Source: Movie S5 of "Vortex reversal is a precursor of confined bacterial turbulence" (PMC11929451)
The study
The authors confine a dense suspension of swimming Bacillus subtilis (strain 1085, concentrated 180-fold) in 30 µm deep cylindrical wells in PDMS, with radii from about 44 to 51 µm. They ask how well size affects the collective motion. Thin PDMS membranes above and below supply oxygen. About 400 wells are filmed at once with a 10× objective, at 50 frames per second for 150 s.

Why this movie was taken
It shows one well from the larger end of the range (listed radius 49.5 µm; matched by file number, though the well looks slightly smaller against the scale bar). The greyscale microscope image carries two overlays: green arrows are the local velocity of the bacteria, measured by particle image velocimetry, and red and blue are vorticity (local rotation) of opposite sign. Arrows and colour can extend slightly past the wall because of the measurement box and smoothing. Single panel, real-time speed, printed clock 0.00 to 149.80 s. Scale bar 20 µm.

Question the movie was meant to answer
How is the collective flow organised in a well of this size, and does its pattern or direction stay the same or change over time?

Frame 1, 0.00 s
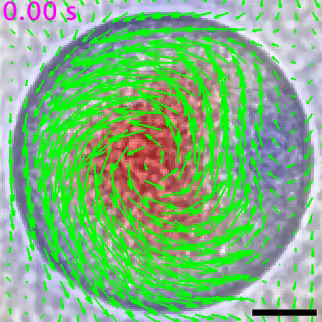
The system is a crowd of *Bacillus subtilis*, rod-shaped cells a few micrometres long that each swim by rotating a bundle of flagella, powered by the proton motive force. The membranes above and below supply oxygen for the respiration that sustains it. From other work, each swimmer pushes fluid out fore and aft, and at high density collisions and these flows align neighbours into jets and swirls tens of micrometres across. In unconfined suspensions the swirls form and break up chaotically; a circular wall of similar size can steer cells along its curve and stabilise a single vortex. The experiment asks whether that order survives in a well near the upper end of the size range, where the crowd may have room for more than one swirl.

At the start, the bacteria share one counterclockwise vortex filling most of the well: velocity is low at its core and high around it, with strong vorticity of one sign in the middle. The circulation is lopsided, its core displaced away from a slow pocket beside one side wall, where vorticity has the opposite sign. This could simply be shear between the fast stream and sluggish cells at the wall, or possibly a small counter-rotating swirl; one frame cannot tell whether it will grow.

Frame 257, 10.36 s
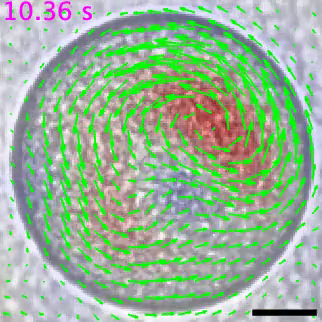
The bacteria keep circulating counterclockwise, but their shared vortex is unsteady. The slow pocket by the side wall fades within about half a second instead of growing, so it was a transient lag rather than a lasting second swirl. Flow then peaks at 2.2 s, loses over 40% of its speed by 3.1 s as the core stretches, and is back by 3.9 s with the same handedness. From about 5 s the vortex core travels around the well in the same sense as the flow, ending far off-centre. Probably the surrounding stream carries the core along, while swimmers realigning with their neighbours distort it.

In the last two seconds the collective flow falls to about half, especially on the side away from the core, and opposite vorticity appears inside the well. Bacteria there still stream the same way, so this marks shear between fast and slow groups, not yet a counter-rotating swirl. Such rapid weakening suggests lost alignment, perhaps because the well leaves room for a vortex smaller than itself. Oxygen shortage is less likely, since the 3 s lull recovered within a second, though oxygen was not measured here.

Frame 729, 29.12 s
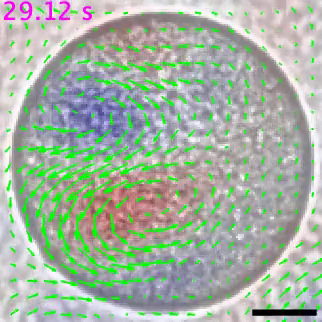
The bacteria lose their single counterclockwise vortex, and for a moment the whole crowd turns clockwise, so rotation in the well is not tied to one direction. The weakening at 10 s was only a dip: by about 13 s the vortex is strong and nearly fills the well again. Further lulls and surges follow around a wandering core, and after a last surge at 18.2 s the vortex is weaker and crowded to one side, with opposite shear along the far wall. Net rotation changes sign near 21.5 s. At 22.7 s four swirls of alternating sign share the well, and by 23 s three clear ones remain, two clockwise and one counterclockwise. A clockwise vortex then grows and fills the well at 26.3-26.9 s. It soon contracts into one half and by 29.1 s shares that half with a counterclockwise partner, a jet between them running toward the wall.

The new rotation emerges through a multi-swirl state, probably as misaligned groups recruit neighbours, so the wall constrains the flow without fixing its handedness. Strong flow returning after each lull argues against a lasting loss of swimming power. The nearly still half at the end may hold poorly aligned cells, or cells moving vertically, which this planar measurement would miss.

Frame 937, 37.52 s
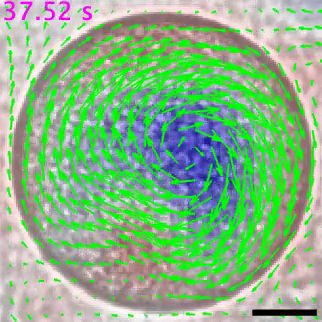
The bacteria again turn clockwise across the whole well, now faster than in their brief clockwise phase near 26.6 s. The switch is not direct. The paired swirls first give way to one counterclockwise vortex at about 30.5 s, so the original handedness briefly recovers. Within 1.4 s it breaks into weaker flow with a clockwise swirl beside a jet and opposite shear. By 33.3 s the clockwise rotation has stretched across most of the well.

Flow nearly collapses from 34.4 to 35.3 s, yet the remaining motion is still partly clockwise, and the vortex rebuilds in that sense, reaching its strongest clockwise flow so far at 37.5 s. The lull therefore did not erase direction here; probably surviving aligned groups seeded the recovery. Individual swimmers can plausibly turn and cross a swirl within a second or so, fast enough for these changes, and the surge shows that their propulsion is intact. Opposite vorticity near the wall now fits fast interior flow shearing past slower cells. Vertical motion during lulls remains possible, and these few switches do not establish a regular rhythm.

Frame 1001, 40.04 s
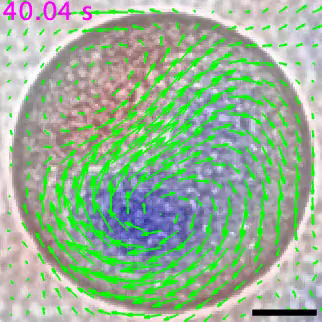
The bacteria keep their clockwise handedness, but the well-wide vortex is short-lived: the surge at 37.5 s fades within a second. Flow first slows in the half away from the core, and by 38.6 s the crowd briefly breaks into a four-part pattern, with the strong clockwise vortex bordered by two patches of opposite vorticity and a weaker clockwise patch diagonally across. Opposing streams appear to meet between them and turn aside.

The dominant vortex survives, probably because its well-aligned swimmers recruit the disordered neighbours, and the small patches fade by 39.2 s. Its core then moves clockwise around the well, about 30 µm in 1.4 s, again in the direction of flow, as during the earlier counterclockwise phase.

Its flank now forms a jet across the well that splits at the wall, some bacteria turning back the other way. This weak counterclockwise return flow looks like a forming partner swirl, not just shear, though whether it will grow is unclear.

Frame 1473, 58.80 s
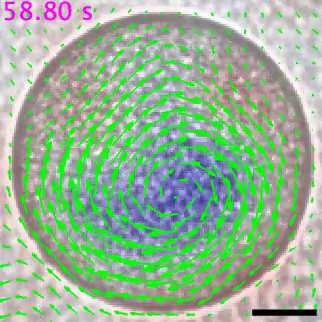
The bacteria keep clockwise rotation ahead through this interval, but counterclockwise partners repeatedly challenge it. The weak return flow at 40 s grows into a true swirl: from 40.6 to 41.4 s a clockwise and a counterclockwise swirl of about equal strength lie side by side across a shared jet, and their circulations nearly cancel. The clockwise one then wins and fills the well with fast flow at 43.4 s. That order fails within about a second, leaving four swirls of alternating sign at 44.5-45.1 s. A second balanced pair forms at 47.6-47.9 s, before a strong clockwise vortex takes the whole well by 49.0 s. Another, smaller counterclockwise swirl appears near 51.2 s and fades.

Twice, then, the clockwise group recovers from an equal pair, so a rival of matching strength does not by itself reverse the crowd. Probably the group that closes its circuit along the curved wall recruits the rest. From 52.6 s no rival swirl closes in the plane. The core elongates by 55.7 s, the flow is strong at 57-58 s, and by 58.8 s it is weaker around a compact, off-centre core. Opposite vorticity along the rim accompanies clockwise flow, so it reflects slowing near the wall.

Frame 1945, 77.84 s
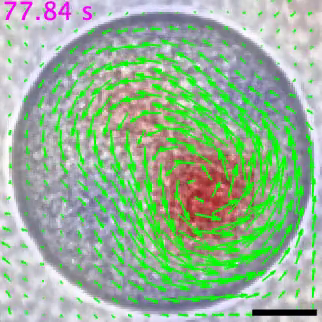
The bacteria reverse a second lasting time and restore their original counterclockwise circulation, so about 32 s of mainly clockwise order was long-lived but not locked in. The clockwise vortex loses cohesion first: from 60 s the flow weakens, and by 62.2 s its core has broken into separate lobes. From 63.0 s it is confined to one half while a counterclockwise swirl grows in the other, the two sharing a jet. They are about equal near 64 s. By 64.4 s the counterclockwise swirl dominates and the clockwise one is squeezed against the wall; by 65.2 s the new core stretches across the centre. Probably cells on the far side of the jet curled back along the wall and then recruited neighbours from a clockwise group already weakened.

The new vortex fills the well strongly at 67.5-68.0 s, then loses more than half its speed within about a second and splits into two same-sign lobes. It is strong again by 72.5 s and weaker near 76 s. At 77.8 s its core is compact and intense but off-centre, while the opposite flank is slow. Bacteria in a formerly sluggish wall pocket now stream fast, so that lull reflected poor in-plane alignment or vertical swimming, rather than cells that had lost motility.

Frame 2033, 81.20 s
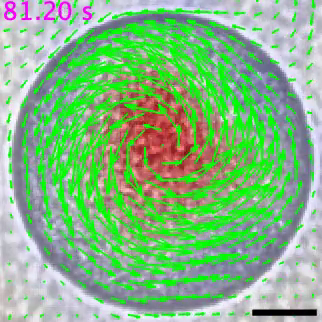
The bacteria consolidate the restored counterclockwise circulation rather than splitting or reversing again, ending with one strong vortex that fills the well around a nearly central core. Recovery is fast but uneven. Within about 0.6 s the off-centre core moves some 15-20 µm inward, the sluggish flank picks up speed and the flow surges at 78.4 s. The circulation then weakens to a low near 80.1 s, with slow cells along part of the wall, and surges again by 81.2 s.

The sluggish region shifts about a quarter turn around the rim with the flow between 77.6 and 78.7 s, then stays in nearly the same sector until about 80.4 s before fading. Most bacteria inside it still stream with the vortex, while motion right at the wall is too weak to read, so its opposite vorticity marks shear rather than a closed counter-rotating swirl. Probably the crowd first carries poorly aligned cells along the wall; once the fast stream leaves the wall and crosses to the other side, it may keep renewing a pocket in its lee. Successive patches forming at different places could look similar. When aligned flow spans the whole rim, the wall can guide it evenly, which may help centre the core. Whether this lasts is not yet clear.

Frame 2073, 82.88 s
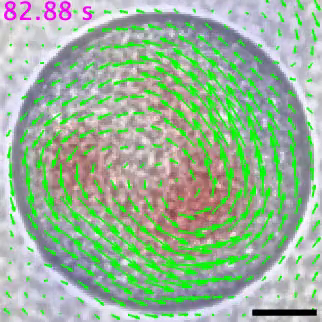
The bacteria cannot hold the centred vortex: within about 1.4 s of its peak the circulation loses much of its speed but stays counterclockwise. As after the 37.5 s surge, order fades straight after its strongest moment, and cells along the rim falter first. From about 81.5 s a slow patch with opposite vorticity forms by the wall and travels roughly a quarter turn or slightly less with the flow before weakening. This closer sequence favours one carried disturbance over unrelated patches.

The core elongates and shifts away from the slow rim by 82.3 s, then splits into two lobes of the same rotation around a nearly still centre. That is a broadened vortex, not a counter-rotating pair. Theory of pusher swimmers predicts that strongly aligned groups amplify bends, which may be what scatters the swimmers here. Coherent flow around the rim does not by itself keep the core centred, weakening my earlier suggestion, but probably helps preserve handedness through the lull.

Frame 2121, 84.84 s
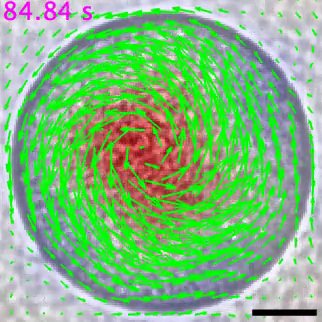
The bacteria regain a strong vortex without changing handedness, and its shape recovers before its speed. Within about 0.6 s of the lull, the two same-sign lobes merge into a broad, rounded core while flow stays modest. Speed then rises steeply between 83.7 and 84.3 s across most of the well, with central vorticity strongest near 84.6 s. Probably swimmers first align along a common circular path, after which their individual flows add up and carry the crowd faster. A rise this quick fits gained alignment better than restored oxygen.

The core drifts counterclockwise about the well centre, with the flow, ending several micrometres off-centre. Cells along one stretch of wall again lag behind the interior, perhaps the start of another disturbance. Surges at 78.4 and 81.5 s, and this one, still building at 84.8 s, hint that the vortex pulses every 3 s or so, perhaps by repeatedly aligning and destabilising, but so few peaks do not establish a rhythm. Pulses in strength need not reverse direction.

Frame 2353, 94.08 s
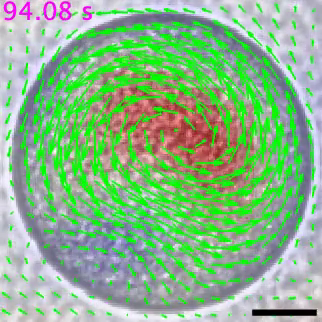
The bacteria hold a strong counterclockwise vortex that fills the well until about 91.3 s, the steadiest order so far, and then it becomes lopsided beside a stagnant pocket. Flow dips by about 30% near 86.0 s and is strong again by 86.8 s. After that its speed stays within about 20% of that level, and circulation at 91.0-91.3 s is still among the strongest of the interval. No lull recurs every 3-4 s here, which weakens the idea of a regular pulse: a well-aligned crowd can stay ordered for several seconds.

Flow weakens from 91.6 s. By 92.4 s the core has stretched into two same-sign lobes, as in the 82 s lull, while bacteria on one flank stream almost straight toward the wall. At 94.1 s the core is compact again but off-centre, and the stream cuts across the well, bypassing cells along the opposite wall, where in-plane motion nearly vanishes. Probably bending of the aligned stream pulled it off the wall's curve, leaving those swimmers unrecruited or swimming vertically. Opposite vorticity there still marks shear, with no clear counter-rotating swirl.

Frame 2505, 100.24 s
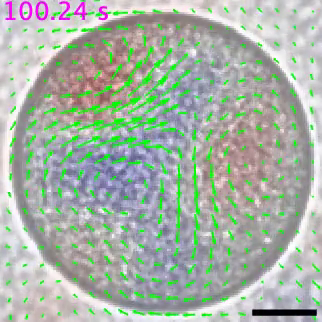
The bacteria lose their well-wide counterclockwise vortex, a handedness held for over 30 s, and end as several competing swirls. The stagnant wall pocket was brief: by 95.2 s its cells have rejoined a strong, well-filling vortex. Within 0.84 s that order fails from the inside. Opposite vorticity appears near the centre while cells at the rim still circle counterclockwise, so breakdown need not begin at the wall, as the 82 s lull suggested.

By 97.2 s a counterclockwise swirl occupies one half, with a jet beside it running to the wall. Flow nearly collapses at 97.7-98.0 s, then a two-lobed counterclockwise vortex briefly re-forms at 99.1 s, as after earlier lulls. This time it does not hold: at 99.4-99.7 s four weak swirls of alternating sign share the well and their circulations cancel. By 100.2 s a jet crosses from one wall and forks, with a clear clockwise swirl on one flank and counterclockwise patches elsewhere, and net rotation is weakly clockwise.

Probably the aligned stream buckled through the core, leaving no dominant group to recruit the rest. The clockwise swirl could seed a third lasting reversal, but the outcome is still open.

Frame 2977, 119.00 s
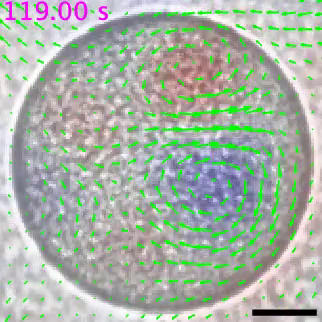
The bacteria reverse a third lasting time, to clockwise, but not through the swirl suspected at 100 s. That swirl pairs with a counterclockwise one across a jet at about 101.4 s and loses: by 103.3-103.9 s the crowd has rebuilt a strong, off-centre counterclockwise vortex. By 106.4 s its core stretches across the well, with fast antiparallel streams on either side. It then contracts into one half while clockwise swirls form opposite. From 108.1 to 109.2 s the two sides are nearly balanced across a shared jet, and by 109.5 s the clockwise vortex dominates. Probably the long, aligned stream bent off the wall, leaving cells beyond it free to curl back the other way.

The clockwise group recruits most of the crowd by 110.6-111.2 s, but unsteadily. At 114.2 s the flow divides into four alternating swirls with almost no net rotation, and by 116.2-116.5 s the clockwise vortex fills the well again. By 119.0 s flow has weakened into a clockwise swirl and a smaller counterclockwise partner, with a jet between them running to the wall and little in-plane motion opposite. Strong flow so late suggests the swimmers remain powered, so this lull more likely reflects lost alignment. Whether this pair precedes a reversal or a clockwise recovery is open.

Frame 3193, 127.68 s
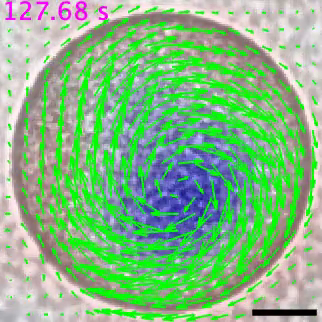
The bacteria end in a strong clockwise vortex filling the well, but only after about three seconds in which counterclockwise rotation leads. The two-swirl state at 119 s resolves in favour of clockwise: its partner fades, and by 120.4 s the clockwise swirl dominates, leaving counterclockwise cells only in a pocket at another stretch of wall. By 121.8 s weak clockwise flow spans the well. At 122.6-122.9 s the crowd splits into four swirls of alternating sign, and the two counterclockwise ones join across the centre. From 122.9 to 125.2 s that group holds the larger share of the well, yet a clockwise swirl persists beside it and it never captures the whole crowd. It fades by 125.7 s, clockwise rotation again leads, and the flow surges by 127.7 s around an off-centre core.

A competing group can therefore take the lead and still lose. During the excursion the two swirls share a jet, and the counterclockwise one weakens while its partner survives along the wall. Probably handedness goes to whichever group recruits enough cells to close its circuit around the rim. The late surge again shows that propulsion is intact.

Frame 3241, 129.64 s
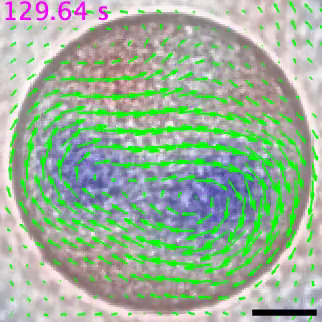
The bacteria lose their strong clockwise vortex within about a second but keep its handedness, stretching it into a two-lobed circulation. Flow stays fast until 128.5 s while the core shifts roughly 10 µm clockwise about the well, with the stream. By 129.1 s speed has dropped sharply and the core has opened around a nearly still centre. It then forms two same-sign lobes, with antiparallel streams on either side.

This repeats the 82 s lull in the opposite handedness, suggesting that the instability belongs to the aligned crowd rather than to one rotation direction. A weak opposite-vorticity patch near the wall again shifts with the flow, though it fades in between and may not be one continuous patch. Probably the aligned swimmers bend off the wall's curve: one stream now cuts across the well, leaving cells beyond it nearly still in-plane. No counter-rotating swirl has closed there. Similar stretched cores have preceded both recovery and reversal, so this shape alone does not predict the outcome.

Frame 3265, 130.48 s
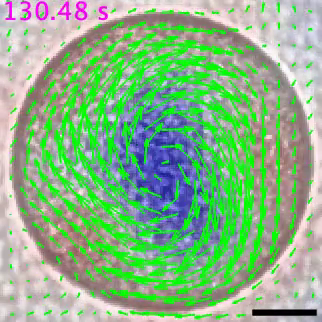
The bacteria recover rather than reverse: within 0.84 s the stretched, two-lobed circulation becomes a strong clockwise vortex spanning the well. The lobes join into one elongated core by 129.9 s, which shortens and strengthens while its long axis turns roughly 60° clockwise, with the flow, ending close to the well's centre. Flow is already faster by 129.9 s and keeps rising, so here shape and speed recover together, unlike at 83-84 s when the core rounded up first.

The cells left nearly still beyond the cross-stream rejoin the vortex, and the slow region shrinks to a strip along the wall that shifts downstream. Its opposite vorticity accompanies clockwise flow, so it marks shear. Probably the same-handed lobes already shared one outer circuit, and as the stream swung round it met and realigned the idle swimmers, letting the wall close the loop. With no competing swirl in the plane, handedness had nothing to lose to.

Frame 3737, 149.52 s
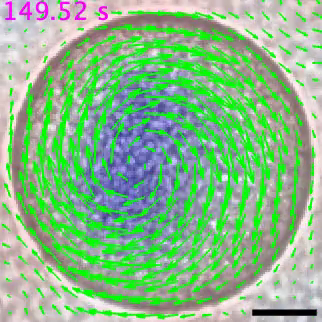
The bacteria stay clockwise throughout these 19 s, with no counter-rotating swirl closing even in the lulls. After a short two-lobed phase near 131 s the vortex fills the well at 132.4-133.8 s. From 137 to 141 s it holds the fastest clockwise flow of the movie, close to the early counterclockwise peaks. At 142.5 s it loses more than half that speed and retreats to one half, while a stream fans out toward the opposite wall, where in-plane motion is weak. By 145-146 s it is strong again. A milder lull beside a slow wall pocket follows at 147.8 s, and it ends well-filling, with a broad core only slightly off-centre.

From about 139.4 to 147.6 s the core circles the well clockwise almost twice, roughly 4 s per turn, through the lull and out again. Probably the stream carries its own off-centre core around, so a lopsided vortex can be a travelling state rather than the first step of a breakdown.

This supports the idea that a surviving core re-recruits disordered neighbours. Probably this well permits both directions while leaving room for competing swirls through which it can switch; with no rival present, handedness lasts. Strong flow this late argues against declining swimming power as the cause of the lulls.

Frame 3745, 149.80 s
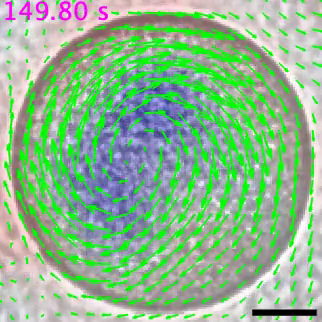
The bacteria end the recording still circling clockwise across the whole well, but their vortex is beginning to loosen. Within 0.28 s average flow drops by roughly a seventh: cells along about a quarter of the rim slow down, while those on the opposite flank stay fast. The core stretches away from the slowing side, and its rotation begins to separate into two same-sign lobes around a weaker centre. Bacteria in the slowing sector now stream more diagonally across the well instead of following the wall's curve.

This resembles the onset of the lulls near 82 and 129 s, in opposite handednesses, and the drops near 141 and 147 s that deepened and then recovered, so another lull may be starting, although the movie stops too soon to show one. Probably the aligned swimmers are again bending off the wall, and their flows no longer add up around the full circuit; a loss of propulsion would not spare one flank. No counter-rotating swirl is visible, and since stretched cores have preceded both recovery and reversal, the next direction remains unknown.

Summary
Swimming *Bacillus subtilis* align through collisions and the flows they generate. The curved wall probably guides these aligned streams into a closed circuit, so a single handedness fills nearly the whole well for a little over half of the movie. That order is unstable: cores wander, stretch or split into same-handed lobes, flow weakens, and opposing swirls form beside jets, sometimes as four swirls of alternating sign.

Circulation was counterclockwise until about 21.5 s and then broke into several swirls. A clockwise vortex filled the well at 26.3-26.9 s, counterclockwise flow led again from 28.5 to 31.5 s, and clockwise circulation took over from 31.7 s. It survived equal counterclockwise partners at 41 and 47.9 s and lasted until 64 s. Counterclockwise flow then led until 108 s, apart from about a second near 100 s, and was strongest and steadiest at 84-91 s. Clockwise flow led afterwards, apart from 122.9-125.2 s, and ended at 149.8 s, slightly loosening. Many lulls recovered without reversal. Strong flow late in the movie suggests that alignment, rather than propulsion, failed, although vertical swimming and oxygen were not measured.

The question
The movie clearly shows that neither pattern nor direction is fixed in this well. The commonest state is one vortex, counterclockwise at 0 and 84.84 s and clockwise at 127.68 s. It gives way to pairs sharing a jet (41, 47.9, 64 and 108-109 s) and to brief four-swirl states (22.7, 44.5, 99.5, 114.2 and 122.8 s). Dominant handedness makes three lasting reversals: the first through a mixed period at 21.5-31.7 s, then at 64 and 108 s. Lasting runs span roughly 20 to 45 s, with several shorter excursions, and the two directions fill the well for similar total times. In other work, bacteria in small circular chambers hold one stable vortex (PMC6203773).

The later two switches pass through a side-by-side pair in which the new handedness wins. Equal pairs also resolve back to the old direction, so what decides the winner is unresolved. Three lasting reversals cannot establish a rhythm. One well cannot show how size matters.

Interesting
First, two-lobed lulls occur in both directions (82 and 129 s), sometimes following surges. Strong alignment may destabilise itself. I am fairly confident of the pattern, but not of the cause. Surges about 3 s apart near 78-85 s did not continue as a regular pulse: the vortex then stayed strong from 86.8 to 91.3 s. Tracking cell orientations in fluorescently labelled subsets before each lull would test the cause.

Second, off-centre cores often travel with the flow, and near the end one circles the well almost twice at about 4 s per turn. Slow rim patches sometimes travel too, but one stayed put for over a second. The stream may carry misaligned cells, or renew a pocket where it leaves the wall. Confidence is high for the core and low for the patches. Tracking sparse labelled cells would separate moving cells from a moving disturbance; fast imaging at several depths would reveal vertical swimming.

Third, handedness often survives near-collapse, as at 34.4-35.3 s, and neither direction clearly dominates. Residual aligned groups may act as a memory, with any chiral bias from flagellar rotation weak or cancelled between the two membranes. Confidence is low from one well. Comparing residual circulation with later direction across many wells, and making the top and bottom surfaces different, would test both ideas.

